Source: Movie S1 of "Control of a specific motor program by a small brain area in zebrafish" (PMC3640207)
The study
The authors use blue light to activate neurons in transgenic zebrafish larvae that express the light-gated channel channelrhodopsin-2, film the behaviour, and compare stimulation of different brain regions.

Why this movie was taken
It is an example of behaviour during optical stimulation. One HuC:itTA/Ptet:ChR2YFP larva, which expresses channelrhodopsin-2 fused to YFP in many, but not all, neurons, has its head held in agarose; the tail and pectoral fins are free and the anaesthetic has been washed out. Larvae in these experiments were about 13-24 days old; this one's age is not given. Blue laser light from a 200 µm optical fibre illuminates the optic tectum from the first frame to the end. Single greyscale view through a dissecting microscope; no fluorescence is shown. Filmed at 200 frames per second, played four times slower. The file has 649 frames. No clock or scale bar.

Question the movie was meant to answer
Do the tail, pectoral fins or eyes move during the illumination, and if so how, when and on which side?

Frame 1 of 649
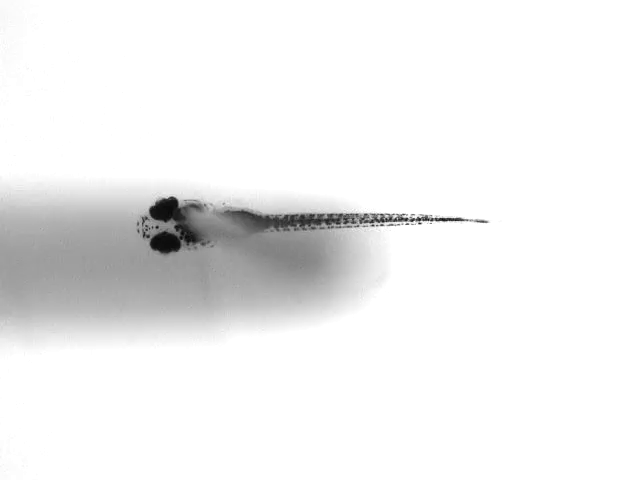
The optic tectum is the larva's main visual centre: it maps retinal input and, in fish generally, its output neurons drive brainstem premotor and reticulospinal cells. Those cells recruit spinal circuits whose motor neurons contract the segmented trunk muscle on one side, or on both sides in alternation, to turn or swim. Tectal output can also reach circuits that move the eyes and pectoral fins.

Here blue light bypasses the retina. It opens ChR2-YFP, a cation channel that depolarises expressing neurons within milliseconds, so the experiment asks which motor programme this tectal activity can trigger. Because HuC-driven expression is broad but patchy, the light probably excites a mixed set of tectal cells and passing axons rather than one defined pathway. Light reaching the eyes could also contribute.

For now the larva is at rest in posture: its pigmented tail lies almost straight behind the held head, with no bend that would show one side's muscle contracting harder. Both eyes are visible, but one frame cannot show whether they are moving, and the pectoral fins cannot be made out clearly. The light is already on, so the straight tail suggests that tectal drive has not yet produced a visible bend, though no pre-light baseline is available.

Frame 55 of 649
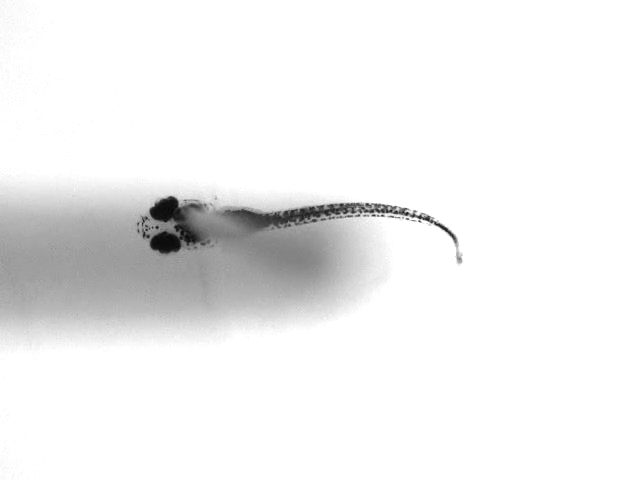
The larva starts a coordinated movement: both pectoral fins act first, then the left trunk muscle, and by frame 55 the right eye begins to turn. After about 80 ms of stillness, if images are duplicated, a pigment spot at each shoulder jumps outward together at frame 33, so both fins abduct in unison. They fold by about frame 41 and abduct again near 47. The tail begins to curl at about frame 45, some 30 ms after the first fin stroke, and by 55 its caudal half bends toward the larva's left (assuming a dorsal view) while the part nearer the body bows to the right. The light may have started before the first frame, so the true latency is unknown.

Left motor neurons probably fired while commissural inhibition held the right side back. The proximal bow appears just after the caudal curl starts, so it could be reaction to the stroke, or right-side contraction there.

Fin, trunk and probably eye muscles being recruited within about 50 ms suggests a command that reaches several hindbrain motor groups, not spinal motor neurons alone.

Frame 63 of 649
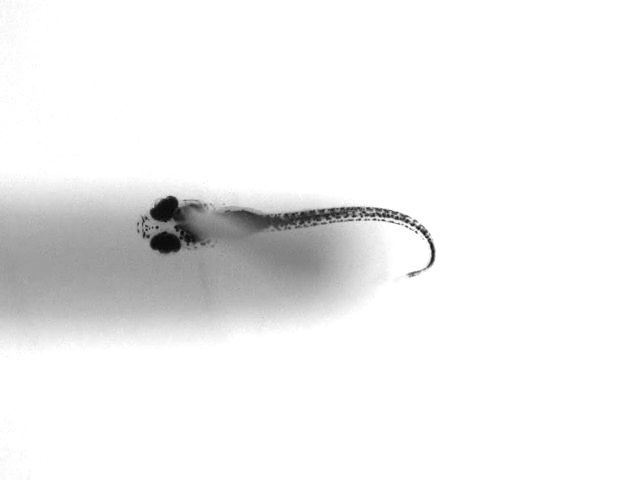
The leftward tail bend deepens into a hook and then nearly stalls, and the right eye rotates rapidly toward the nose. The tail tip, which pointed sideways at frame 55, points back toward the head by 63; most of that swing is done by 59, in about 10 ms if images are duplicated. One strong left motor burst is probably being balanced by drag and by stretch of the opposite side. The right-bowed proximal tail peaks near 57 and flattens as the tip slows, which favours reaction to the caudal swing. Curvature stays caudal, unlike a typical Mauthner C-bend, although agarose limits rostral bending.

The front edge of the right eye swings toward the midline by roughly 10° within about 30 ms, while the head pigment stays still, so its medial rectus has probably fired a saccadic burst. The left eye starts a far slower nasal drift, so this is not a conjugate leftward glance. In natural hunting the eye opposite the prey converges almost fully on the first swim and the other only partly (PMC3650304); a left bend with a strongly converging right eye fits that pattern.

Both fins are out again near 57 and folded by 63.

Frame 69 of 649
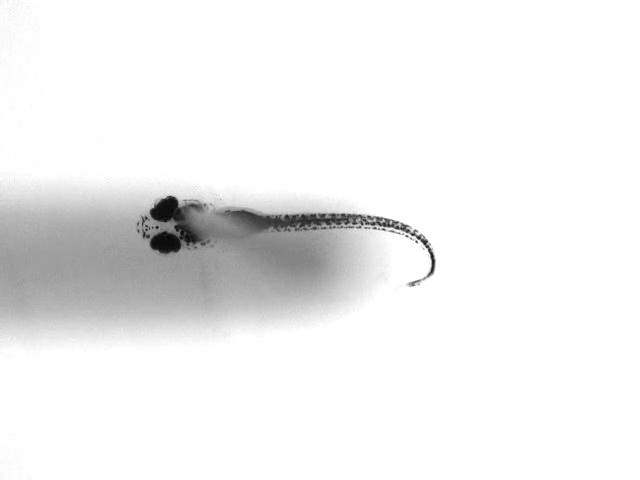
The larva holds its leftward caudal hook while the tail nearer the body loses its right-sided bow and comes into line with the trunk. Over about 15 ms if images are duplicated, this straightening carries the whole hook farther left, while the tip keeps pointing back toward the head. The tip's sideways travel therefore comes mostly from the proximal tail, not from tighter caudal curling.

The fading bow further supports passive reaction to the fast flick: as drag on the caudal tail falls, stretched tissue can recoil. Left muscle shortening closer to the body, or an early right-side contraction ending, would look similar. The persistent hook suggests that left-side tension outlasts the fast swing. No right counterbend has followed, so alternating swimming is not visible.

Both pectoral fins abduct together at frames 65–67 and are folding by 69, about 25 ms after the previous stroke, so they beat while the tail is held. In other work the fins beat in unison during J-turns in most cases, but alternate in slow swimming (PMC3281131). The right eye stays in its new nasal position and the left creeps nasally.

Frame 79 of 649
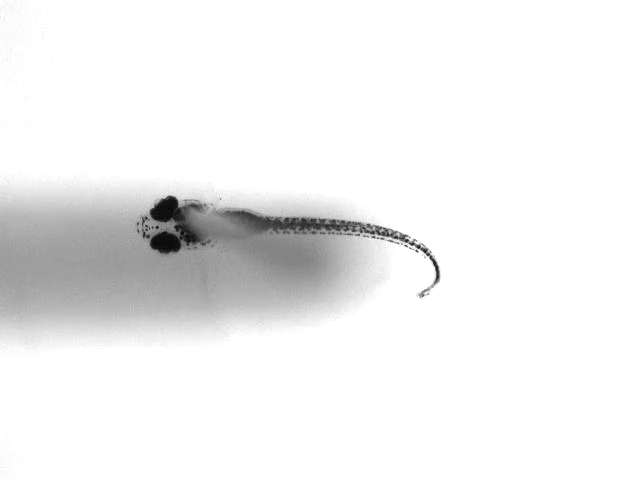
The larva is spreading its leftward bend toward the body while the caudal hook slowly opens. The middle tail, nearly in line with the trunk at frame 69, now slopes left, and the tip points less toward the head. This takes about 25 ms if images are duplicated, with small, steady steps much slower than the initial flick.

Passive recoil should mainly return the middle tail toward straight, so its passage into a left bend suggests active left muscle there, though momentum could contribute. The hook may open because caudal left muscle is relaxing or because drag resists the tip as the middle tail sweeps left; early right-side activity is also possible, but there is no right counterbend. Tail-first bending differs from the usual head-to-tail swim wave. In other work, prey-orienting J-turns use one-sided caudal bends together with eye convergence and fin strokes in unison; one bend cannot identify the programme, but all three elements are now present.

Both fins abduct again at 75–79. The right eye holds its nasal rotation and the left has turned nasally by about 2°.

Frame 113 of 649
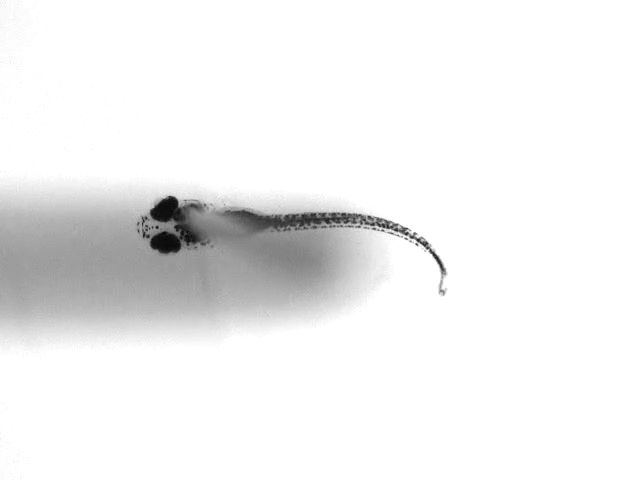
The larva partly relaxes its first bend, then bends the caudal tail left again without an intervening swing to the right. The hook opens until about frame 109, apart from a re-curl near 95 that follows a left bend of the middle tail and is probably a weak extra contraction. The tail is straighter by then but has not crossed the midline. By frame 113 the bend deepens again within about 10 ms if images are duplicated, some 160 ms after the first bend began.

This speed suggests a fresh burst from left motor neurons, since passive recoil would keep straightening the tail. The tail near the body bows right again, supporting reaction to the caudal stroke, though right-side contraction there remains possible. Repeated one-sided caudal bends make a J-turn-like programme more plausible than alternating swimming. Continuous light may be sustaining tectal drive while downstream circuits set the rhythm.

Both pectoral fins keep beating in unison about every 25 ms, including while the hook slowly opens, so their drive does not need a tail beat. The right eye stays nasally rotated and the left creeps further nasally.

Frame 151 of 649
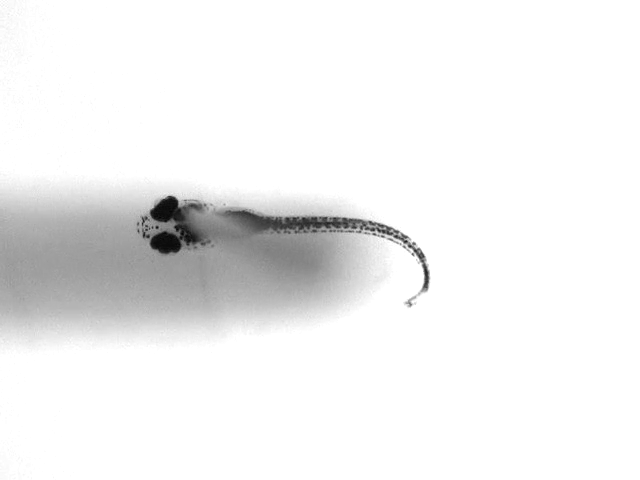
The larva now repeats the leftward tail bend rhythmically, so the spinal circuit is cycling while the turn bias persists. The caudal hook peaks near frames 115, 131 and 153, and the tail opens near 125 and 145 without crossing the midline. If images are duplicated, the cycles last about 40 and 55 ms, or roughly 21 Hz. Each hook is tighter than the last, so drive shows no sign of fading.

Within a cycle, left curvature appears in the middle tail when the caudal tail is open, then caudally, then at the tip. This suggests a head-to-tail wave of left motor firing, unlike the tail-first start of the opening bend. Recoil or brief, weaker right-side contractions could reopen the tail.

The fins run about twice as fast: both abduct in unison roughly every 24 ms, or about 42 Hz, giving about two fin strokes per tail bend. Between about 145 and 151 the right eye probably makes a second, very small nasal step of about 2°. With one-sided caudal bends, fins in unison and both eyes turned nasally, the pattern resembles a hunting J-turn in more than its tail.

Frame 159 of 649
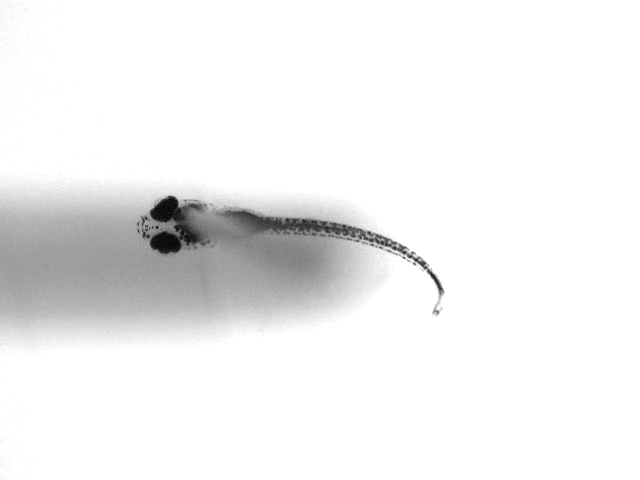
The larva is unloading the caudal hook while passing its left bend into the next cycle, so this is the opening phase of the rhythm. The hook peaks at about frame 153; then, over about 15 ms if images are duplicated, the tip swings from pointing well headward to nearly sideways. Meanwhile the middle tail goes from almost in line with the trunk to sloping left, and the tightest curvature shifts toward the tip.

This order fits a head-to-tail wave: rostral left muscle is probably starting its next contraction as caudal muscle relaxes. Elastic recoil and water drag could also open the hook, but they explain the new left slope less well. No right counterbend appears.

Both pectoral fins are abducted at 153, at the peak of the hook, and the right one has folded by 159. This completes one more stroke of their faster rhythm. Both eyes hold their nasal rotation.

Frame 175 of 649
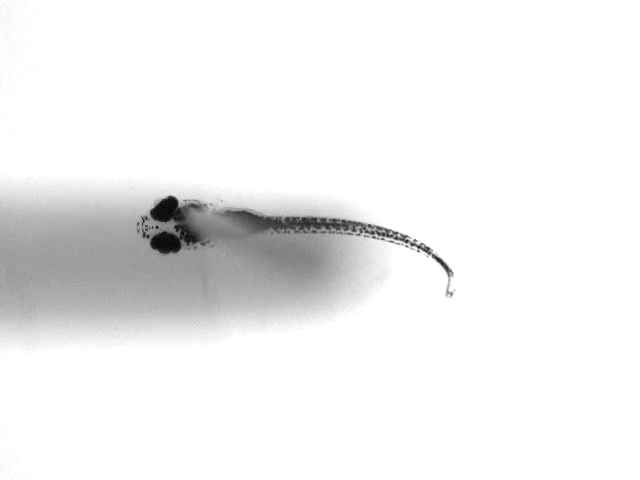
The larva completes another leftward tail beat, so the spinal rhythm continues with its one-sided bias intact. Left curvature peaks in the middle tail at about frame 165, moves caudally by 167, forms a hook at 170, and remains mainly near the tip by 175. This again supports a head-to-tail wave of left muscle activity. The hook peaks about 43 ms after the one at 153, if images are duplicated, within the range of the earlier cycles.

The tail then opens within about 12 ms and is already straighter at frame 175 than it was at 159, although it stays left of the midline. Left drive may be weakening in this beat, or right muscle may be helping recoil reopen the tail; one cycle cannot separate these.

Both pectoral fins abduct near 162 and again near 171, so one stroke falls while the middle tail is bending and the next at the hook. That keeps the ratio of about two fin strokes per tail beat. The eyes keep their nasal rotation.

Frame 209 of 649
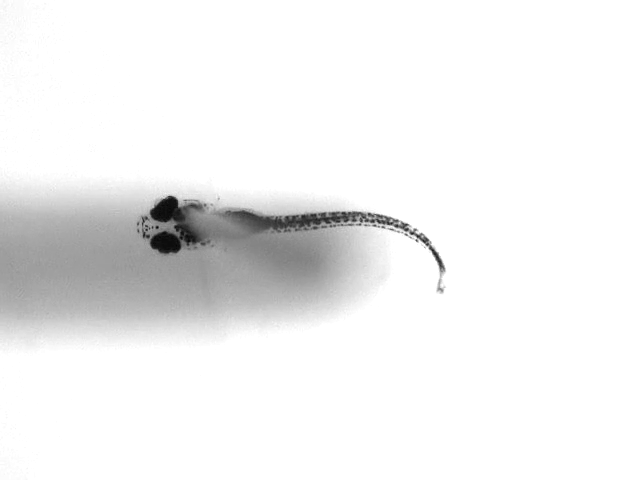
The larva continues its one-sided tail rhythm with smaller beats. The middle tail bends left at frame 183 and a hook follows at 187–189, with the tip pointing sideways or just headward; it is clearly shallower than the hook at 170. The tail then opens and barely changes between about 197 and 203, still left of the midline. From 205 the middle tail bends again, and by 209, about 15 ms after 203 if images are duplicated, the caudal half curls sharply left and the proximal tail bows right.

The two intervals, about 45 and 56 ms, are close to earlier cycles, so the rhythm generator is still running. Left motor bursts are probably weaker or shorter, leaving time for muscle to relax and the tail to settle between beats. The brief plateau resembles elastic recoil running out, with residual left tone possible. The absence of a right swing keeps the tail pattern J-turn-like.

Both pectoral fins keep their faster, largely unison beat throughout, including near 191 and 201 while the tail opens and settles. The eyes hold their nasal rotation.

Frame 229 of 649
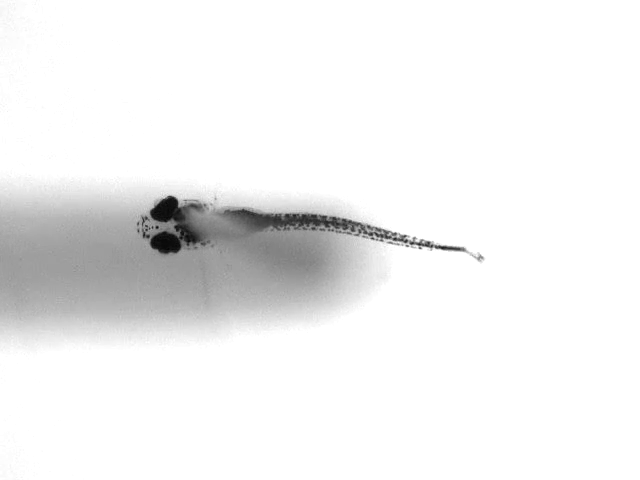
The larva finishes one left beat, rests briefly, then starts another on the same side, so the gaps between spinal bursts are lengthening. The hook peaks near frame 210 with the tip turning only slightly headward, much less than at 153, and it opens by 217. Left muscle was probably driven more weakly or briefly. The tail then barely moves from 219 to 226, about 20 ms if images are duplicated, still curved left, which suggests residual left tone or stalled passive recoil.

By 229 the middle tail swings abruptly left while the caudal tail trails in a slight opposite curve. This fits a new rostral left contraction with the tip lagging through drag, though caudal right-side activity is possible. The whole tail has not crossed to the right.

During the tail's rest the right fin stays partly abducted, at about 217–223, the left abducts near 221–223, and both are out again at 229. Fin drive therefore continues when the trunk shows no stroke. The eyes hold their nasal rotation.

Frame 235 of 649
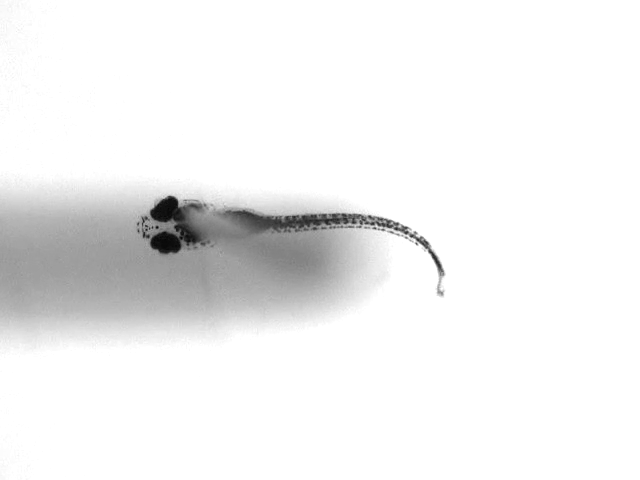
The larva carries the new left contraction down its tail, so this burst runs as a head-to-tail wave. The middle tail slopes more steeply left by frame 231 while the caudal tail still trails in its opposite curve. By 233 that curve is gone and the tip sweeps left, and by 235 the bend is concentrated caudally with the tip pointing sideways, about 15 ms after 229 if images are duplicated. The brief trailing curve fits drag on a tip not yet actively bent, though a short caudal right-side contraction cannot be excluded.

As the bend moves caudally, the middle tail swings back toward the trunk line, through relaxation or reaction to the caudal stroke. The similar posture at 209 came about 65 ms earlier, so left bursts are recurring more slowly than the former 48 ms cycle.

The pectoral fins, both abducted at 229, have folded by 235 as the tail curls. The eyes hold their nasal rotation.

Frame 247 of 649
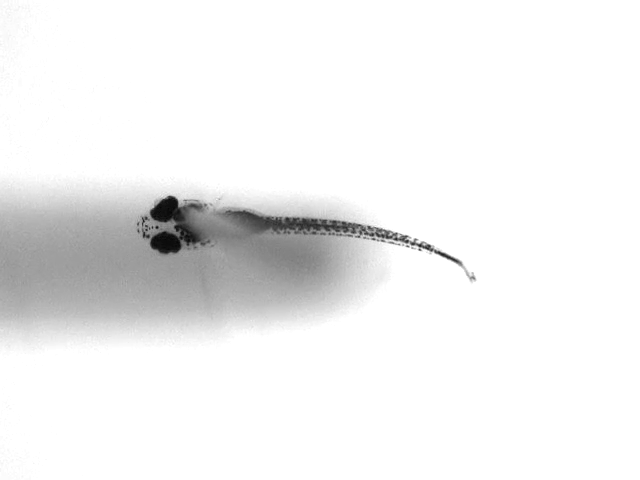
The larva ends this left burst and lets the tail unload, so left motor output again comes as a brief pulse, not a sustained contraction. The bend finishes travelling into the tip, which turns slightly headward by frames 237–239, less than at 153. Between 239 and 243, about 10 ms if images are duplicated, the hook opens quickly; it then slows through 247, with the whole tail in a shallow left curve.

Fast opening that decelerates is what elastic recoil against drag would produce as caudal left muscle relaxes, though a brief right-side contraction could start it. The tail stops short of the midline, so right muscle is not producing a full counterstroke, and residual left tone is likely. The middle tail settles leftward as the hook opens, too gently to show that another left contraction has begun.

Both pectoral fins abduct at about 239, fold by 245, and begin the next stroke by 247. The right fin therefore makes a full cycle within this unloading phase and is not simply held out. The eyes keep their nasal rotation.

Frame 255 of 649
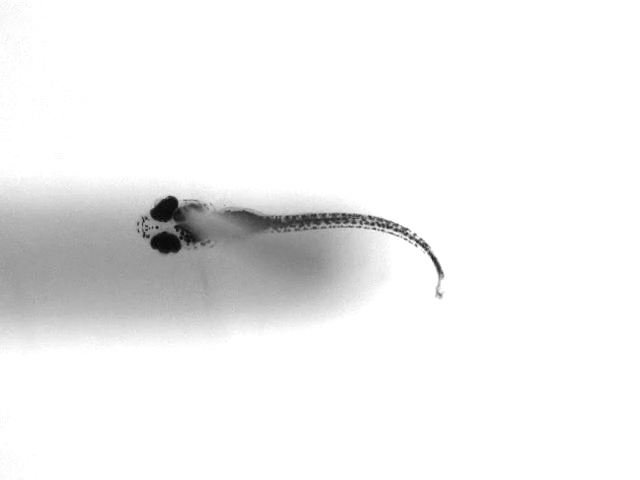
The larva fires another left tail beat almost at once, so the spinal rhythm has picked up again with its side bias intact. The shallow left curve holds through frame 248. By 251 the middle tail bends left while the caudal tail stays nearly straight; the bend then passes caudally by 253, and by 255 the tip points sideways. That sequence, about 17 ms if images are duplicated, again fits a head-to-tail wave of left motor firing. As the caudal tail curls, the tail near the body swings into a slight right bow, probably in reaction to the stroke.

A similar posture occurred at 235, roughly 50 ms earlier, close to the former 48 ms cycle and shorter than the preceding 65 ms interval. The lengthening of the gaps has therefore reversed for this beat, so the timing of left bursts varies from beat to beat while their side does not.

Both pectoral fins are abducted near 249 and have folded by 253, as in the previous beat. The eyes hold their nasal rotation.

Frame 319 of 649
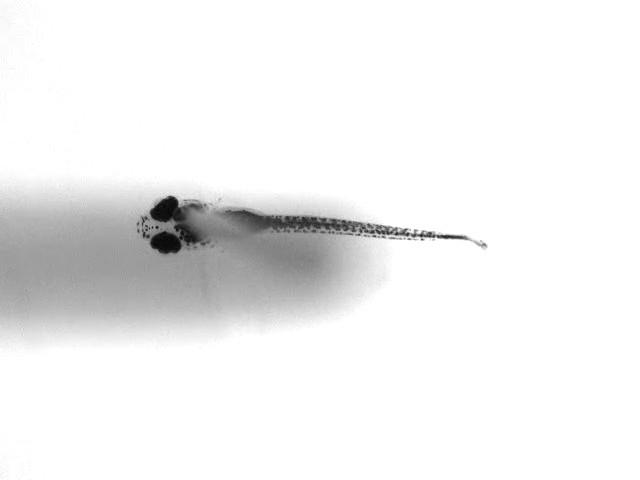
The larva's left-biased rhythm slows, weakens, and then gives two more beats. If images are duplicated, the hook opens within about 27 ms of frame 255, and the tail then creeps open until about 285 with no bend where a 48 ms rhythm would place one. The next hook comes at 293, about 93 ms after the last, so one beat was probably skipped. It is shallower and confined closer to the tip, consistent with shorter or weaker left motor drive.

At 309 the middle tail slopes steeply left while the tip trails in an opposite curve, so rostral left muscle has contracted again. The bend runs to the tip and forms another small hook at 313, about 48 ms after the one at 293, then opens within about 15 ms. At 319 the tail is nearly straight, still left of the trunk line.

The pectoral fins do not skip: both abduct near 259, 269, 281, 291 and 301, straight through the tail's gap. Their rhythm is therefore separable from trunk bursts. By the end they slip out of step, the left fin abducting near 315 while the right is folded. The eyes hold their nasal rotation.

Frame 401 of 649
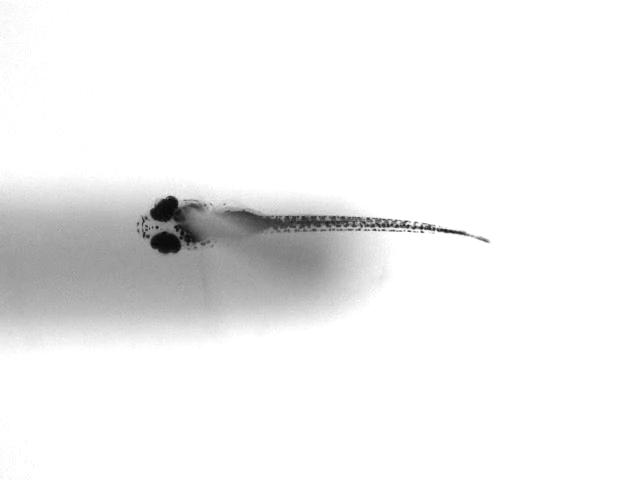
The larva's swim-like episode has ended, although the blue light is still on. At frame 321 the middle tail slopes left with the tip trailing, and by 329 this bend has run to the tip without forming a hook, so one last weak left contraction probably occurred. The right pectoral fin makes a final, longer abduction at about 319–327 without the left, and folds by 331. Tail and fins therefore stop within about 10 ms of each other, if images are duplicated. From 333 to 401, about 170 ms, the tail straightens in small, shrinking steps; left motor bursts have ceased and it is creeping back passively, with slight residual tone possible.

Tail beating lasted roughly 0.7 s. Its end under constant light could reflect ChR2 desensitising to a lower steady current, adaptation or inhibition in the tectum, or hindbrain and spinal circuits that end bouts themselves.

Both eyes stay rotated nasally after the tail and fins stop, so the oculomotor command, or the circuit holding eye position, outlasts the locomotor one. In natural hunting, high vergence is likewise sustained throughout prey tracking (PMC7618497).

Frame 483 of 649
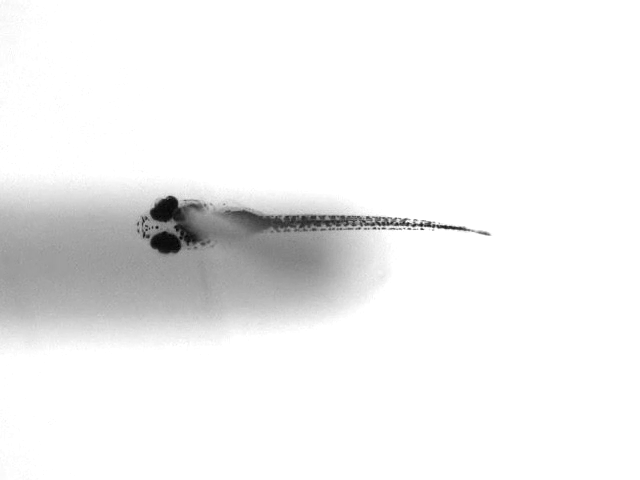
The larva's tail and fins stay quiet under continuing light, and the tail only creeps toward rest. From frame 401 to 483, about 205 ms if images are duplicated, the tip drifts back toward the trunk line in small steps in one direction and remains slightly left. No bend starts in the middle tail, and no hook or right counterbend appears. Together with the stillness before 401, this makes about 375 ms without a beat, more than seven of the earlier 48 ms cycles, which strengthens the view that the bout has ended.

Muscle twitch relaxation should be finished well within this time, so the remaining creep probably reflects viscoelastic recovery of the tail, or faint left tone draining from the motor pool. In other work, ChR2 keeps passing a reduced steady current under constant light, so the tectal cells may still be depolarised but no longer drive the brainstem strongly enough to restart swimming.

The pectoral fins stay folded. Neither eye moves, but both keep the nasal rotation gained during the bout, so medial rectus tone persists and some oculomotor drive probably continues.

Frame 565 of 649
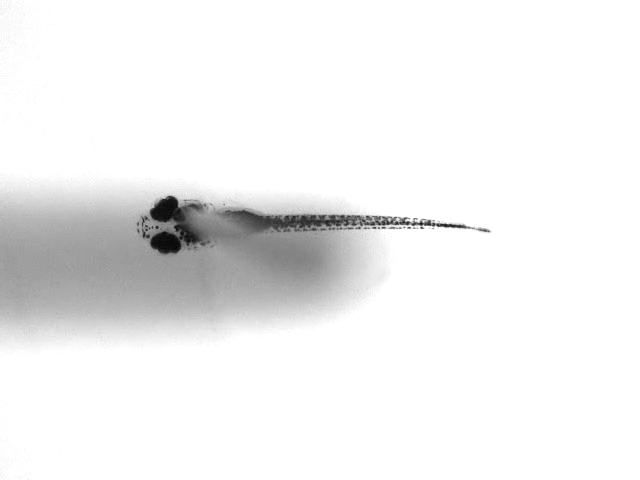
The larva remains quiet under the light, its tail settling almost imperceptibly. Over about 205 ms, if images are duplicated, the tip drifts marginally closer to the trunk line and stays slightly left, with no bend, hook or right counterbend. The creep is slower than before 483, as expected of passive tissue approaching equilibrium; the remaining curve may be slight left tone or simply this larva's resting posture.

The tail has now gone about 580 ms without a visible beat. The first bend came after about 110 ms of filmed light, so illumination that accompanied bout onset has not evoked another in roughly five times that interval. This suggests that the pathway to locomotion now responds less than at the start, through reduced ChR2 current, tectal adaptation or inhibition, or a refractory brainstem or spinal circuit. It also makes a mere pause between beats unlikely.

The pectoral fins stay folded. Both eyes hold their nasal position without drifting back, so a complete loss of drive upstream of all motor systems is not the simplest reading, although gaze-holding circuits could maintain the posture by themselves.

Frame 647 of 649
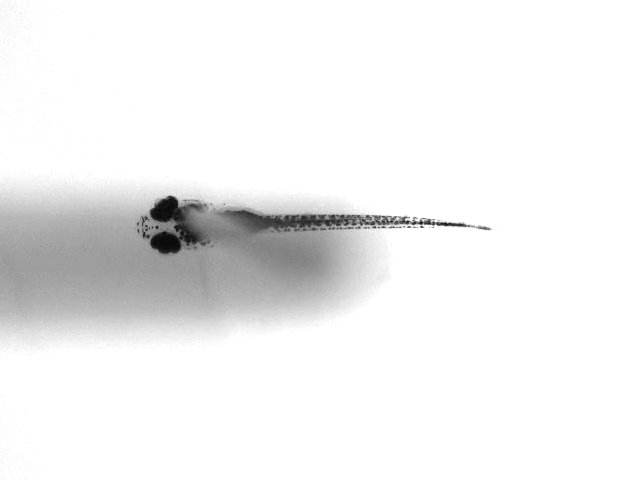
The larva stays quiet to the end of the movie with the light still on, and its tail only completes its slow return. Between frames 565 and 647, about 205 ms if images are duplicated, the tip drifts very slightly closer to the trunk line, with no bend, hook or right counterbend. Because the tail was still straightening, the curve at 565 was not yet its final resting posture; viscoelastic recovery or fading left tone could explain the drift.

The quiet period now spans nearly 0.8 s, longer than the roughly 0.7 s of beating. Tectal illumination was therefore accompanied by one bout of repeated left tail bends, not by movement for as long as the light lasted. ChR2 desensitisation, adaptation and bout-ending circuits remain possible causes, and without a pre-light baseline one bout cannot prove that the light triggered it.

The pectoral fins, which beat in unison through the bout, stay folded. The eyes are still converged compared with frame 1, the right by roughly 10° and the left by about 5°, so the one lasting effect is on gaze.

